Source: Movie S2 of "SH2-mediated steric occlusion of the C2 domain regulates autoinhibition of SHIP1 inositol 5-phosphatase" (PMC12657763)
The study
The authors purify human SHIP1, an immune-cell enzyme that removes a phosphate from the membrane lipid PI(3,4,5)P3, and ask how its different domains control its membrane binding and activity.

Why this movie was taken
It compares three versions of SHIP1 on an artificial, cell-free membrane. Each is fused to the fluorescent protein mNeonGreen and imaged by single-molecule TIRF microscopy, which lights only a thin layer at the glass, so bright spots are membrane-bound particles. Left: mSHIP1(ΔCTD), lacking the disordered C-terminal domain and the Rho-binding domain (RBD), a segment predicted to mediate dimerization. Centre: SHIP1(ΔCTD), lacking the C-terminal domain but keeping the RBD. Right: full-length SHIP1. The fluid bilayer is 96% DOPC, 2% PI(3,4,5)P3 and 2% MCC-PE lipid carrying a phosphotyrosine peptide that SHIP1 can bind. In the associated figure the solution concentrations were 20 pM (left construct) and 50 pM (other two). Room temperature; 52 ms between frames; clock in seconds, 0 to 10.348 s; scale bar 2 µm.

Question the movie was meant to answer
Do the three versions differ in spot brightness, movement, or time spent on the membrane?

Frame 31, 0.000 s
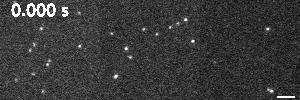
SHIP1 is a soluble enzyme that must reach a membrane to meet its substrate. In immune cells, PI3-kinase makes PI(3,4,5)P3, and SHIP1 removes the 5-phosphate to give PI(3,4)P2, while its SH2 domain docks on phosphotyrosines of activated receptors. Here a fluid bilayer supplies only lipid and phosphotyrosine peptide, so any difference in binding should come from the protein itself. In earlier work the lipid-binding core alone touched such bilayers too briefly to time, whereas tethered phosphotyrosine peptide recruited SHIP1 strongly [PMC10448276], so the SH2–peptide bond probably does most of the holding. A molecule arriving from solution appears as an mNeonGreen spot, diffuses with whatever it holds, and vanishes when it dissociates or bleaches. Brightness reports how many fluorophores travel together, so an RBD-mediated dimer should be up to twice as bright as a monomer, and probably slower if it grips more ligands.

All three proteins are already on the membrane, sparsely enough to resolve as single particles. About ten mSHIP1(ΔCTD) particles are bound, mostly dim. SHIP1(ΔCTD) shows a similar number, but several are clearly brighter, as expected if some are dimers. Full-length SHIP1 has only about four, two bright and two dim, although it was supplied at the same concentration as SHIP1(ΔCTD); perhaps the C-terminal domain hinders docking. Unequal concentrations, chance in small numbers and motion blur limit these comparisons, and one frame cannot show mobility or dwell time.

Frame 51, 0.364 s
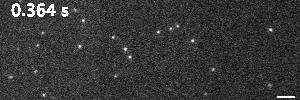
All three SHIP1 versions exchange with the membrane within a third of a second, so some contacts break almost at once while others hold. Among the mSHIP1(ΔCTD) particles, one close pair vanishes within one frame, a newcomer near that spot lasts about a frame, and others mostly drift roughly half a micrometre or less; one hardly moves, perhaps caught on a defect.

SHIP1(ΔCTD) loses one of its brightest particles between 0.104 and 0.156 s, while another stays bright and almost still. A third drops abruptly to a dim spot at the end. That could be a dimer losing one fluorophore to bleaching, but a dim neighbour was intermittently visible beside it, so the bright particle may simply have gone, leaving the neighbour.

Full-length SHIP1 loses one of two adjacent bright particles and gains two: one is discernible near the field edge by 0.104 s and stays mostly dim, the other appears at 0.260 s. Its continued arrivals show that the C-terminal domain does not prevent docking. Mobilities still overlap too much to rank.

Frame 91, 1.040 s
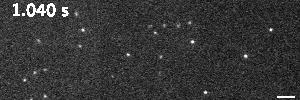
Full-length SHIP1 now behaves like a firmly held, possibly dimeric enzyme. One bright particle barely moves for 0.68 s, another drifts only about 0.2 µm, and a bright newcomer, first seen at 0.832 s, is still in place at 1.040 s. The drifting one is the faint arrival near the field edge. It had been dim in most frames up to 0.416 s, then from 0.468 s gave two to three times as much light and kept it. A second molecule may have joined it, or a dimer may have landed almost where a monomer left; a landing partway through one exposure cannot explain so many dim frames.

mSHIP1(ΔCTD) mixes holding and turnover: three particles can be followed for the whole interval, drifting from less than 0.2 µm to about half a micrometre, and a fourth stays put, while several others last a few frames and some smear within an exposure. Smearing lowers apparent brightness, so dimness alone does not prove monomers.

SHIP1(ΔCTD) is also mixed: one bright particle stays nearly still, another is lost after 0.364 s, and several dim ones appear blurred. A further one vanishes at 0.572 s and reappears at almost the same place by 0.676 s. mNeonGreen blinking is likely, so brief disappearances are not always dissociation; rebinding at a sticky site is possible.

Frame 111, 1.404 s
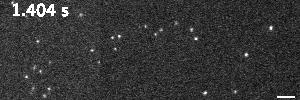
All three bright full-length SHIP1 particles remain bound throughout, each within about 0.3 µm. Lipids in fluid DOPC bilayers usually diffuse farther than that in one or two exposures, so each enzyme probably grips several ligands, or a defect holds it. A dimmer full-length arrival at 1.092 s is equally restrained, so slow motion need not require double brightness; it may be a monomer or a dimer with one dark fluorophore.

SHIP1(ΔCTD) gains a bright particle by 1.144 s that scarcely moves and appears dimmer at 1.404 s, while an established one disappears between 1.196 and 1.300 s. A dim neighbour goes dark and returns in place, again suggesting blinking or rebinding.

Several mSHIP1(ΔCTD) particles can again be followed, two of them drifting only about 0.1 µm. Others turn over quickly. One flickering particle, occupying a place where signal has come and go before, brightens sharply for a single frame at 1.144 s, so momentary brightness is a poor guide to dimerization and a fixed sticky site is possible there. Looser grip without the RBD remains plausible, but unproven.

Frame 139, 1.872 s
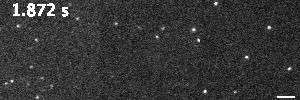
Full-length SHIP1 is accumulating on the membrane because arrivals outpace losses. All three bright particles and the dimmer 1.092 s arrival remain bound, each ending within about 0.3 µm of where it began. The dim one fades and recovers in place, so holding firmly still does not require high brightness. A fifth particle appears at the field edge by 1.508 s, perhaps diffusing in rather than docking, and a bright sixth is present at 1.872 s.

SHIP1(ΔCTD) again mixes durable and brief contacts. A bright particle and a dimmer neighbouring pair persist, while several others disappear. Another site, dim and variable through 1.768 s, is bright by 1.872 s. A second molecule may have joined, possibly through the RBD, but reduced blur or recovery from blinking could also explain it.

mSHIP1(ΔCTD) turns over several particles, yet one newcomer lasts from 1.560 to 1.872 s and two older particles persist. Without the RBD, SHIP1 can therefore still hold the membrane for hundreds of milliseconds, so these populations differ by degree at most.

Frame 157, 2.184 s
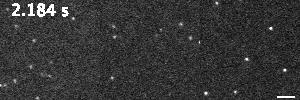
Full-length SHIP1 keeps its hold: all six particles stay bound for the whole 0.31 s, with no clear gains or losses, so the accumulation I described has paused. Five end within about 0.25 µm of where they began, while one creeps steadily by about 0.5 µm. That steady motion argues that this enzyme rides on mobile lipids rather than being stuck to a defect.

About half a dozen mSHIP1(ΔCTD) particles can be followed throughout, several moving only 0.3 µm or less, while one cluster changes almost every frame. These lasting, slow particles should blur little yet remain dimmer than most full-length ones, which better supports a monomer without the RBD, though focus and illumination could contribute.

SHIP1(ΔCTD) holds on longer than its turnover suggests. Its brightest long-lived particle, bound since 0.000 s, has drifted to the field edge, which cuts off part of its light without its having let go. Another held since 0.000 s dims in place at 2.184 s. A particle that arrived by 1.716 s stays beside an older one, and two more appear by 2.132 s. One bright particle fades, is almost missing at 2.028 s, returns in place at 2.080 s and is gone at 2.184 s, probably blinking before loss, or rebinding.

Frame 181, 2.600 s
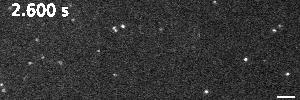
Full-length SHIP1 now shows both halves of its binding cycle: one of the six particles vanishes between 2.444 and 2.548 s, by release, bleaching or a longer blink, while a dimmer one appears at 2.600 s. The other five stay bound. Two of these end about 0.45–0.55 µm away, one moving mostly before 2.340 s and then pausing, which supports anchoring to mobile lipids over fixed defects.

SHIP1(ΔCTD) exchanges more. The particle that had dimmed in place at 2.184 s, after 2.2 s on the membrane, is gone in the next frame. The long-lived particle at the field edge dwindles and shifts about 0.8 µm along it, so its fading is probably partial departure from view. A newcomer, faint at 2.444 s, is bright from the next frame and stays put; partial exposure at landing or a second molecule joining could explain this. Two neighbours close to about 0.3 µm, far too distant for RBD-mediated dimerization to be inferred.

Three mSHIP1(ΔCTD) particles persist, drifting about 0.1–0.4 µm, so slow movement still overlaps with full length. Another, if correctly linked, travels nearly 1 µm from 2.392 to 2.600 s. All remain comparatively dim, consistent with monomers.

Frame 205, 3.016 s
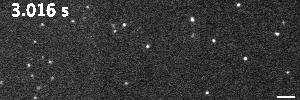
Full-length SHIP1 resumes accumulating: one particle at the field edge disappears after 2.756 s, while two bright ones arrive, leaving seven. One drifts slowly by about 0.3 µm after 2.756 s; the other is bright when first seen at 3.016 s. If these are dimers, they probably formed in solution, since encounters should be rare at this density. A much fainter full-length particle holds one spot from about 2.55 to 2.91 s, then vanishes. It lies where a faint one flickered in the first 0.1 s of the movie, so a fixed sticky site is likely. Two others move about 0.5 µm, so a firm hold does not mean immobility.

SHIP1(ΔCTD) shows a close encounter. A dim particle is present from 2.704 s; at 2.860 s a much brighter one lies against it, the two look elongated, and by 3.016 s they form one compact, bright spot. The partner was already bright when first seen, so two monomers pairing through the RBD is not the simplest reading; a preformed dimer landing beside a monomer, below the resolution limit, fits as well. Another SHIP1(ΔCTD) particle lands at 2.964 s and is bright one frame later.

At least four mSHIP1(ΔCTD) particles persist, several drifting roughly 0.3 µm or less. Slow, durable binding clearly does not require the RBD.

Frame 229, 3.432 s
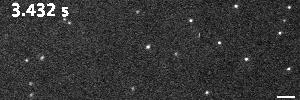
Full-length SHIP1 holds on while mSHIP1(ΔCTD) is shed. All seven full-length particles stay bound for 0.42 s, including a dim, flickering one, and a bright eighth appears by 3.328 s. One moves about 0.6 µm, mostly between 3.068 and 3.224 s, then pauses, as expected for an enzyme carried on mobile lipids. Another hardly moves, so a defect could hold it.

mSHIP1(ΔCTD) falls from about twelve visible particles to five or six. Four are followed essentially throughout: one nearly still, three drifting about 0.4–0.6 µm. The RBD is dispensable for durable binding, but without it lasting contacts may be rarer. A monomer also goes dark with one bleaching or blinking event, whereas a dimer can stay visible, exaggerating the difference.

SHIP1(ΔCTD) keeps two bright particles but loses a third between 3.068 and 3.224 s, passing through a faint stage; an older particle, held since 0.000 s, also goes after 3.172 s. Beside one of the bright pair, a faint particle lies about 0.4 µm away at 3.172–3.224 s, perhaps the dim partner of the earlier encounter leaving, while the bright one hardly changes. A dimmer, blurred particle wanders nearly 1 µm, consistent with a weakly held monomer among probable dimers.

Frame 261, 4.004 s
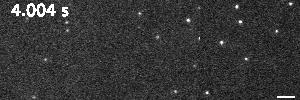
Full-length SHIP1 is now exchanging rather than accumulating. The dim, flickering particle is gone by 3.484 s, and a bright one held since 1.820 s, almost 2 s, disappears after 3.796 s, while a bright newcomer appears by 3.848 s and stays, leaving seven. The six others keep hold throughout, drifting about 0.4 µm or less, and one scarcely moves. At about 3.95 s two of them dim without letting go, the change expected if a dimer loses one fluorophore, though two or three frames cannot exclude blinking.

SHIP1(ΔCTD) makes a similar change. A bright, nearly still particle dims from 3.796 s, is missing at 3.900 s, and is back in place at about half brightness at 3.952 s. Faint particles 0.8 and 2 µm away are therefore separate arrivals, and this one kept its place. Probably the same long-lived particle shows again, partly clipped, at the field edge.

mSHIP1(ΔCTD) stays sparse. Three particles persist, drifting roughly 0.4–0.9 µm, and a fourth wanders over 1 µm before it is lost at 3.900 s. Two neighbours, one at the place where signal keeps recurring, are resolved by 3.640 s and only one remains by 3.796 s, without clear brightening. Crowding alone can therefore mimic a dimer.

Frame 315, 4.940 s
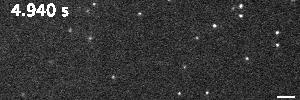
Full-length SHIP1 continues to exchange while most bound particles keep their grip, and the visible count rises from seven to eight. Five persist: one moves about 0.6 µm, mainly before 4.316 s, then pauses, while another fades over the last 0.2 s, perhaps a dimer losing one fluorophore, or blur or blinking. The two that dimmed near 3.95 s mostly stay at the lower level, one of them without moving more than 0.1 µm; in-place loss of one fluorophore from a dimer fits this well. A newcomer first seen at 4.056 s later drifts about 0.8 µm; two more appear by 4.628 s, one at the field edge. A bright particle vanishes after 4.836 s. If it was a dimer, release explains this more simply than two bleaching events. Another slides along the field edge, so not every disappearance is dissociation.

SHIP1(ΔCTD) loses a bright particle between 4.108 and 4.316 s, and a dim one drifts nearby until about 4.6 s. The half-bright particle lasts in place to 4.524 s. The particle at the edge is fully in view again by about 4.3 s. A modestly bright newcomer stays bound from 4.108 s, drifting about 0.7 µm.

mSHIP1(ΔCTD) thins to about three particles at 4.732 s, then several dim ones appear. One newcomer lasts from 4.160 s to the end, so turnover and durable binding still coexist without the RBD.

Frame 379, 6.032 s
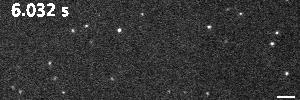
Full-length SHIP1 pairs a long hold with a telling loss of light. Five particles stay bound for the full 1.09 s; three stay within about 0.3 µm, while two travel roughly 0.6 µm, mostly after 5.668 s, as expected for protein carried on mobile lipids. Just after 4.94 s one of them, and at about 5.20 s another, drops to roughly 60% of its signal and stays there without moving away, as a dimer should when one mNeonGreen bleaches. Two others are gone by 5.096 s and a bright one arrives by 5.980 s. A faint, flickering particle keeps its place from about 5.0 s, where a bright one had just vanished; it may be a remnant, or a sticky site.

SHIP1(ΔCTD) thins to one visible particle at 5.876 s, though a second flickers back in the next frame. A bright newcomer is lost after 5.616 s, two older particles disappear by 5.8 s, and the long-lived one at the field edge is gone after 5.252 s. A very bright one appears by 5.928 s, a candidate dimer that arrived preassembled, though an aggregate is possible.

mSHIP1(ΔCTD) gains particles. At least four persist throughout or nearly so and two more hold for over half a second, while one covers about 1.6 µm. Mobility looks more varied than in full length, but some lasting contacts form in both.

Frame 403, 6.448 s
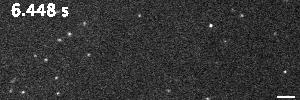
SHIP1(ΔCTD) now shows that brightness does not guarantee a lasting grip: its very bright arrival is gone between 6.084 and 6.188 s, after at most about 0.2 s and with no dim stage caught. Release of the whole complex explains this more simply than several fluorophores bleaching together, so a transient aggregate seems at least as likely as a preassembled dimer. Elsewhere two particles draw together into a bright, elongated spot at 6.188 s and both are dark at 6.240 s. A faint signal then flickers back at the place of one of them, so that one may have stayed bound while its neighbour left; no lasting dimer formed. Two other particles persist.

mSHIP1(ΔCTD) gains members, reaching about ten. Four earlier particles hold on while drifting roughly 0.3–0.6 µm, and two newcomers remain from 6.292 s, so docking and retention proceed without the RBD. One streaks within an exposure, suggesting a looser hold.

Full-length SHIP1 mostly holds on, with several particles moving 0.3 µm or less. A recent arrival drops to about 60% of its signal near 6.29 s and stays bound, another step consistent with one fluorophore lost from a dimer. A different one drifts about 0.7 µm, dims at 6.396 s and is gone by 6.448 s; stepwise bleaching is possible, but so are blur or departure mid-exposure.

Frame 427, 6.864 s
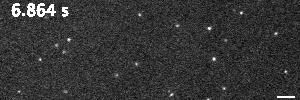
Binding now outpaces loss for full-length SHIP1, which keeps its established particles for 0.42 s, except a dim one slipping out at the field edge, and gains two: one visible faintly by 6.604 s, the other bright by 6.760 s and still held. One established particle stays almost put, then shifts between 6.708 and 6.812 s, probably by riding its lipids. A dim one disappears and returns within about 0.1 µm, so it probably blinked while bound, although rebinding is possible.

SHIP1(ΔCTD) rises from two visible particles to six. One of the gains, bright from 6.500 s, sits where a particle had flickered since 6.084 s, so it is more likely a bound molecule recovering, or a sticky site refilled, than a fresh arrival. Another, seen by 6.604 s, barely moves afterward, while a third lasts only from 6.552 to 6.760 s. The previous thinning was therefore probably chance exchange and dark states, not a loss of binding sites.

mSHIP1(ΔCTD) falls from about eleven to six, with three particles lost by 6.500 s. Four persist, three drifting about 0.6–0.7 µm, and a newcomer lasts from 6.708 s. Durable binding survives without the RBD, but here these molecules move farther than most full-length ones, which fits fewer membrane contacts.

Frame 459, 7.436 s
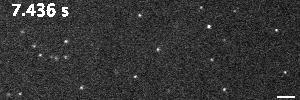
Another full-length SHIP1 complex shows the kind of change expected if a dimer loses one fluorophore. One of the brightest particles scarcely moves, then dims sharply in place between 7.332 and 7.436 s. Continued binding at its old position makes one bleaching event attractive, although one or two dim frames cannot exclude blinking or a lost partner. Most other full-length particles remain within about 0.4 µm. Two long-held ones end: one, already dimmed in a single step at 5.20 s, is gone by 7.020 s, and one followed since the first 0.1 s slides out at the field edge after 7.176 s, so its seven-second visit ends by leaving the view rather than by seen release. A newcomer shows only from 7.072 to 7.176 s.

SHIP1(ΔCTD) keeps one particle nearly still, and another lasts from 6.968 s. A close pair stays resolved, about 0.5 µm apart, until both are gone by 7.332 s, so proximity here did not produce dimerization.

mSHIP1(ΔCTD) rises from six particles to about ten. Three are retained, drifting roughly 0.3–0.5 µm, but another, if correctly linked, covers nearly 2 µm, mostly between 7.020 and 7.228 s. Without the RBD, mobility remains varied, probably reflecting different or changing numbers of membrane contacts.

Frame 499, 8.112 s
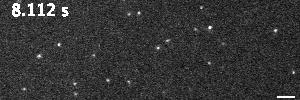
MSHIP1(ΔCTD) now provides an informative control: without the RBD, a second particle comes to lie beside another between 7.748 and 7.852 s, and by 8.008 s they form one elongated bright spot that is still irregular at 8.112 s. They probably only overlap below the resolution limit, so similar mergers with SHIP1(ΔCTD) cannot establish RBD-mediated dimerization. Two other mSHIP1(ΔCTD) particles remain bound, drifting about 0.7–0.9 µm.

Full-length SHIP1 retains six particles, including a dim, flickering one. Four end within about 0.5 µm of where they began, while one creeps by about 0.9 µm, again as expected for enzyme carried on mobile lipids. The one that dimmed at 7.436 s becomes faint from 7.644 to 7.852 s, then recovers about 0.3 µm away. Such reversible dimming makes me less confident in a single-bleaching reading for this particle. A bright particle is gone by 7.644 s after a faint stage.

SHIP1(ΔCTD) keeps two almost immobile particles while its visible count roughly doubles. One bright spot appears abruptly at 7.956 s and elongates at 8.008 s; by 8.060 s three dimmer particles lie near it within about 1.2 µm of each other or slightly more. They are visible together, so this is a burst of neighbouring arrivals or a complex parting, not one fast molecule.

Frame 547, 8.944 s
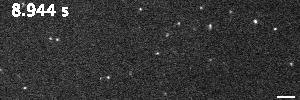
MSHIP1(ΔCTD) now shows that its close encounter produced no lasting complex: the merged spot resolves into two particles again at 8.164 s, is gone by 8.216 s, and by 8.268 s only a dimmer particle lies about 1.2 µm away, itself gone by 8.684 s. Most others are lost by 8.528 s, but one stays nearly in place and another drifts about 0.6 µm, ending with a neighbour that arrived or separated from it.

Full-length SHIP1 holds better: four particles remain visible throughout, three ending within about 0.3 µm while one creeps about 1 µm. A bright newcomer first seen at 8.424 s also stays. Another is missing from 8.268 to 8.476 s, then returns within 0.3 µm, so a long blink or rebinding is likely. The brightest long-held particle elongates at the end, through sudden motion or a close arrival.

SHIP1(ΔCTD) retains at least four particles, and a newcomer from about 8.3 s barely moves. A much fainter signal flickers at one fixed point where it has recurred since early in the movie; that looks like a sticky site, not diffusing enzyme. Here the RBD-containing versions persist better, though doubled fluorophores may contribute.

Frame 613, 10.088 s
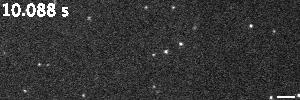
Full-length SHIP1 now shows that its grip is long but finite: apart from a faint flickering one, only two of its particles stay bound for the full 1.14 s. One drifts about 0.7 µm; the other, visible since the first frame of the movie, flickers and ends within 0.3 µm of its start. The elongated particle becomes a single compact bright one by 9.100 s, so any close partner was fleeting. Held since 4.056 s, it dims almost in place at 9.724 s and is gone by 9.880 s, which could be stepwise bleaching of a dimer, or blur and release. Another, held since 5.980 s, goes after 9.672 s. Two bright particles arrive at the field edge.

SHIP1(ΔCTD) gains a bright particle by 9.256 s that stays bound, while two older ones persist, drifting about 0.4–0.7 µm; one of these has been held since 3.432 s, so dwell times of several seconds are not confined to the full-length protein.

The mSHIP1(ΔCTD) pair appears as one elongated spot at 9.308 s, then a brighter and a fainter particle, and both are gone by 9.724 s. Yet a newcomer holds nearly still for about 0.8 s, and another drifts 0.65 µm. Retention thus overlaps, but visits of many seconds are commonest with full length.

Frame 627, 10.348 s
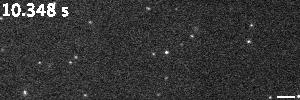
As the movie ends, full-length SHIP1 shows brief contacts beside durable ones. At least two particles stay bound for 0.26 s; one, within about 0.1 µm, drops to about 60% of its signal and stays there, again like a dimer losing one fluorophore. The particle held since 0.000 s, dimmed long before, is last seen at 10.244 s after ten seconds on the membrane. One newcomer is seen only at 10.140 s, and a bright one docks in the last frame.

SHIP1(ΔCTD) keeps one bright particle and a dimmer neighbour almost still, and a newcomer from 10.140 s also holds. Another bright one nearly disappears in place after 10.296 s; with no later frame, release, bleaching and blinking cannot be separated.

mSHIP1(ΔCTD) retains at least four particles, several drifting about 0.2 µm, and gains one by 10.244 s that stays. One fades, then ends bright and elongated, perhaps joined by a neighbour.

Over the whole movie, roughly half of full-length particles, a minority of SHIP1(ΔCTD) and essentially no steadily tracked mSHIP1(ΔCTD) particles are bright enough for two fluorophores, and bright ones step down to the single level while still bound. That supports dimers in the RBD-containing forms. Both RBD-containing forms also move less per frame, and full length stays visible longest, although more fluorophores per particle contribute to that.

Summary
SHIP1 cycles between solution and membrane, where it can reach PI(3,4,5)P3 and bind phosphotyrosine peptide. The movie reports binding, not catalysis. From 0.000 s all three versions are bound as sparse particles that arrive, drift and vanish. Full-length SHIP1 rises from about four particles to about eight by 3.380 s, then fluctuates through exchange; it lands least often but holds longest, one particle lasting from 0.000 to 10.244 s and another from about 0.1 s until it leaves the field after 7.176 s. SHIP1(ΔCTD) mixes bright, nearly still particles with dim ones, thinning at 5.876 s before recovering; one dim particle holds from 3.432 s to the end. mSHIP1(ΔCTD) is steadily dimmer, moves most and fluctuates, sparse near 4.5 s and again after 8 s, yet a few particles hold for seconds. Several bright full-length particles drop in one step to the single-fluorophore level while still bound (about 3.95, 4.94, 5.20, 6.29 and 10.1 s). Brief mergers, including one without the RBD at 7.748–8.112 s that separated again by 8.164 s, left no demonstrable new complex.

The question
Yes for brightness and movement, tentatively for time. About half of full-length particles (11 of 23), a minority of SHIP1(ΔCTD) (10 of 62) and no mSHIP1(ΔCTD) particle (0 of 60) start clearly above the mSHIP1(ΔCTD) level, and full-length steps end close to that level. This fits dimers that need the RBD, with clipped display values making the twofold difference look smaller; most SHIP1(ΔCTD) particles nevertheless look single. Typical squared displacement per frame is two to three times larger for mSHIP1(ΔCTD) than for either RBD-containing form, which do not differ from each other. Pooled visible time averages about 2.1 s for full length, against 0.7 s for SHIP1(ΔCTD) and 0.6 s for mSHIP1(ΔCTD). A dimer survives one bleaching event, there is one field per protein, and an earlier study found the same roughly 0.9 s slow dwell for full length and a C-terminally truncated form [PMC10448276], so this movie cannot assign the longer hold to the C-terminal domain.

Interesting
First, single-step dimming in place is the movie's best dimer evidence. Confidence is moderate to high for full length, less for SHIP1(ΔCTD), where one bright particle falls to less than half its signal in place at 3.8–4.0 s. Counting steps on immobilized protein, and dimer-breaking RBD mutants, would test it.

Second, landing and holding differ. Trackable arrivals run at about 9 per second for mSHIP1(ΔCTD) at 20 pM, 8 for SHIP1(ΔCTD) and 3 for full length, both at 50 pM. Pairing can halve the number of landing particles, and the C-terminal domain may slow docking. Confidence is low to moderate, because blinking and broken tracks inflate arrivals. Matched concentrations and mass photometry would help.

Third, faint signals recur at fixed points: one in SHIP1(ΔCTD) from 1.4 to 9.15 s, one in mSHIP1(ΔCTD) from the start to about 6.2 s. Defects or adsorbed, blinking protein are likely (moderate confidence), so immobility alone does not prove multivalent grip. Peptide-free bilayers, an SH2 mutant and immobilized mNeonGreen would separate these causes.

